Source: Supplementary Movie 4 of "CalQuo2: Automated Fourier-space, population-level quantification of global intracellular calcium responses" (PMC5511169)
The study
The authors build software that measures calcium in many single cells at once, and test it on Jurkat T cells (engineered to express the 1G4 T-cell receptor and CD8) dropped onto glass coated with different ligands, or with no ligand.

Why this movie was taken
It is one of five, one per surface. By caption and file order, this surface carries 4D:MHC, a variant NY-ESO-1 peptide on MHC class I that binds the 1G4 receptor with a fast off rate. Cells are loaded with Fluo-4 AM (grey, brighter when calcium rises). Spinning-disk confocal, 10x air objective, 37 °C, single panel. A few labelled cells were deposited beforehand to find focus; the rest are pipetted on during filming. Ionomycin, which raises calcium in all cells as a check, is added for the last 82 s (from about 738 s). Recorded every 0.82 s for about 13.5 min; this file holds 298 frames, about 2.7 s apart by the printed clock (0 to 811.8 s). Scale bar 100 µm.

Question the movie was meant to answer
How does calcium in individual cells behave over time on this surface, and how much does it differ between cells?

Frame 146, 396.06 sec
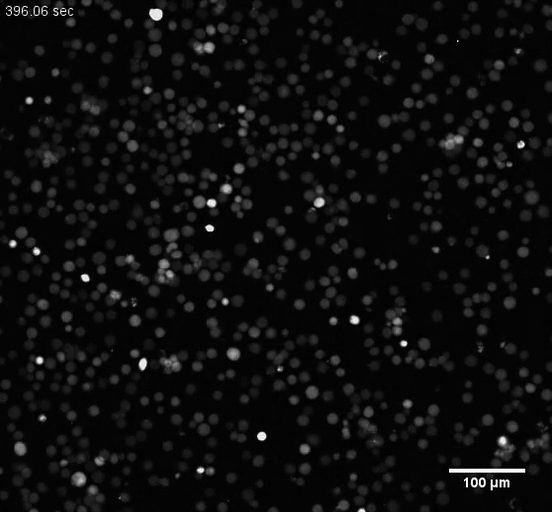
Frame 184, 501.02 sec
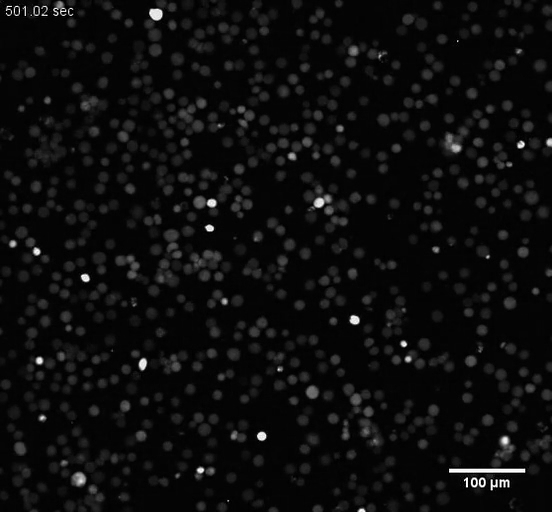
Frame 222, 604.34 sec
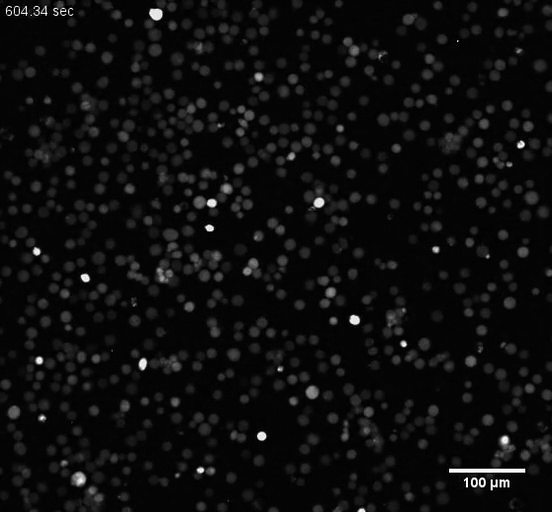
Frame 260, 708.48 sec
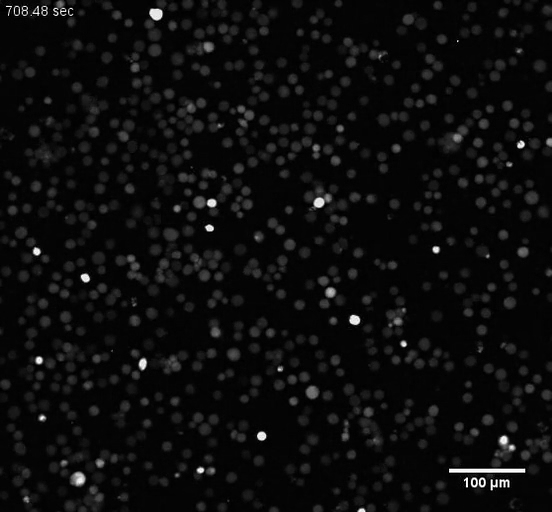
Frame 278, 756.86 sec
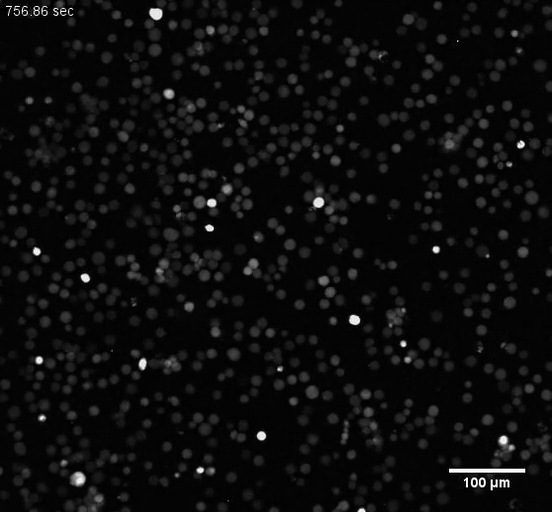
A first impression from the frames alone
Late pulses are several-fold rarer on 4D than on ligand-free glass. Measured in the summary: between 400 and 700 s, 7-10% of cells pulse in each 100 s here, against 27-37% without ligand. Adding a ligand appears to lower later activity. Inference: the strong shared early response may leave a refractory state (1G4 downregulation, Orai1 inactivation, altered stores), or firm adhesion may stop contact-driven pulses. Most cells later rose with ionomycin, so lost dye is not the explanation. Each surface is a single movie with different landing times.

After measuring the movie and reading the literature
Late calcium pulses rarer on T-cell ligand
Several minutes after landing, 205 of 652 T cells on the 4D ligand still make calcium pulses, against 357 of 548 on ligand-free coated glass, a contrast the paper already reports as fewer oscillating cells on ligand.

What cannot be tested comes first: there is one film per surface, and neither stores, receptor level nor calcium add-back was measured. The cause is therefore inference.

What is seen is clear. Between 400 and 700 s, 205 of 652 cells on 4D pulse at least once, against 357 of 548 without ligand. Per 100 s, at a strict threshold, it is 8-11% against 30-36%, close to the reader's figures. "Several-fold" is the upper end: the ratio is about two at lenient thresholds and about three at strict ones, because pulses on 4D are also smaller.

The usual artefacts do not make it. Injected pulses are recovered equally and fixed regions agree, empty sites are silent, and quiet-cell baselines are flat in both films. Aligning cells to landing or to their own largest early peak keeps the gap.

It is not special to 4D. UCHT1 (207 of 842), OKT3 (106 of 599) and 9V (57 of 745) are quieter still.

The reader's leading cause, a refractory state left by a strong first response, is mostly contradicted as a per-cell rule. On 4D the first response's size and length do not predict late silence. Standardised for both, 66% of no-ligand cells and 35% of 4D cells pulse late, and 4D cells without a detected first response are also quiet (17 of 50 against 123 of 212). Some results favour it: long first responses predict fewer pulses without ligand, and large ones do on UCHT1. The rest of the reader's list, such as a lasting effect of bound ligand or firm adhesion, stays open.

Loss of mobilisable calcium in medium without added calcium is possible. In the four ligand films late pulsers rise more with ionomycin, but without ligand that link is absent after control for baseline and first response.

The source paper already holds the finding, with replicates. Fig. 5d gives an oscillatory fraction of about 0.72 without antigen and about 0.42 on 4D; my rough count gives 0.80 and 0.47, though it disagrees on UCHT1. The authors read single fluxes as stronger stimulation. Fig. S1 shows EGTA lowering no-ligand oscillations, so medium calcium feeds them. Fig. S2 shows the same flat late phase on 4D.

What is left as new is a refinement from single films, so interest is low. Calcium add-back at 400 s on each surface, in replicate, would separate the remaining causes.

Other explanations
1. Refractory state set by each cell's own first response (first reader's idea; about 15% as a full account). Tested, mostly against. On 4D neither amplitude (rho 0.03, p 0.51) nor width (rho -0.04, p 0.35) predicts late pulsing. Standardised for first-response amplitude and width, no ligand 66% vs 4D 35%, difference 24-38 points; 3 other ligand films likewise 33-66 points by CI. 4D cells with no detected first response are not livelier: 17 of 50 vs 123 of 212 without ligand, p 0.003. For it: longer first responses predict fewer late pulses without ligand (rho -0.29), larger ones do on UCHT1 (rho -0.25), but on OKT3 larger ones predict more (+0.17). In the bin amplitude 3-5, width 90-200 s the surfaces nearly agree (26% of 182 vs 32% of 25).
2. Continuing effect of bound ligand (receptor loss, inhibition, Orai1 inactivation), about 35%, untested. Overlaps with store loss.
3. Firm adhesion stopping contact-driven pulses, about 10%. Cells barely move in either film (median 0 vs 1 pixel); otherwise untested.
4. Later landing without ligand: rejected.
5. Bleaching, dye, detection: rejected.
6. Film-to-film difference as the whole cause, about 10%: cannot be excluded from these films; made unlikely by the paper's replicates.
7. Neighbour-to-neighbour spread: no excess without ligand, 56 coincidences vs 58.6 by chance.

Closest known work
PMC5511169 (source, opened in full): nearest. Same cells, surfaces and contrast, with replicates; scores whole recordings. Left as new: only the late-window rate, the first-response matching and the ionomycin link, all from single films.
PMC4643230 (opened, passages): Jurkat cells landing on coated glass; scores triggering, not oscillation.
PMC10641176 (opened, passages): antigen-evoked Jurkat oscillations, which continue in calcium-free medium in a bursting form; this weakens a simple empty-store account. No ligand vs none comparison found.
PMC7859345 (opened, passages): ligand-free nickel-lipid bilayers trigger calcium in Jurkat cells, more slowly than OKT3 glass; no late-pulse rate found.
PMC4657482 (search abstract only): 1G4 Jurkat cells on five pMHC surfaces, early contact rather than calcium.
PMC4293621 could not be opened.

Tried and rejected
Nine detector settings: direction of none vs 4D holds in 9 of 9, size varies. Inverted traces as noise control were uninformative, since troughs between real pulses count as events; replaced by empty sites and injected pulses. A first measure of early activity suggested that 4D cells with longer early activity pulse more late (20, 30, 43%); it mixes in repeated early pulses and vanished when only the first response was measured. Local density: little effect (29-34% on 4D, 61-68% without ligand). The raw claim that late pulsers have a larger ionomycin rise in every film was withdrawn: without ligand it is p 0.06 raw and absent after control. On 9V quiet-cell baselines drift up 23%, so its exact rate is less secure.

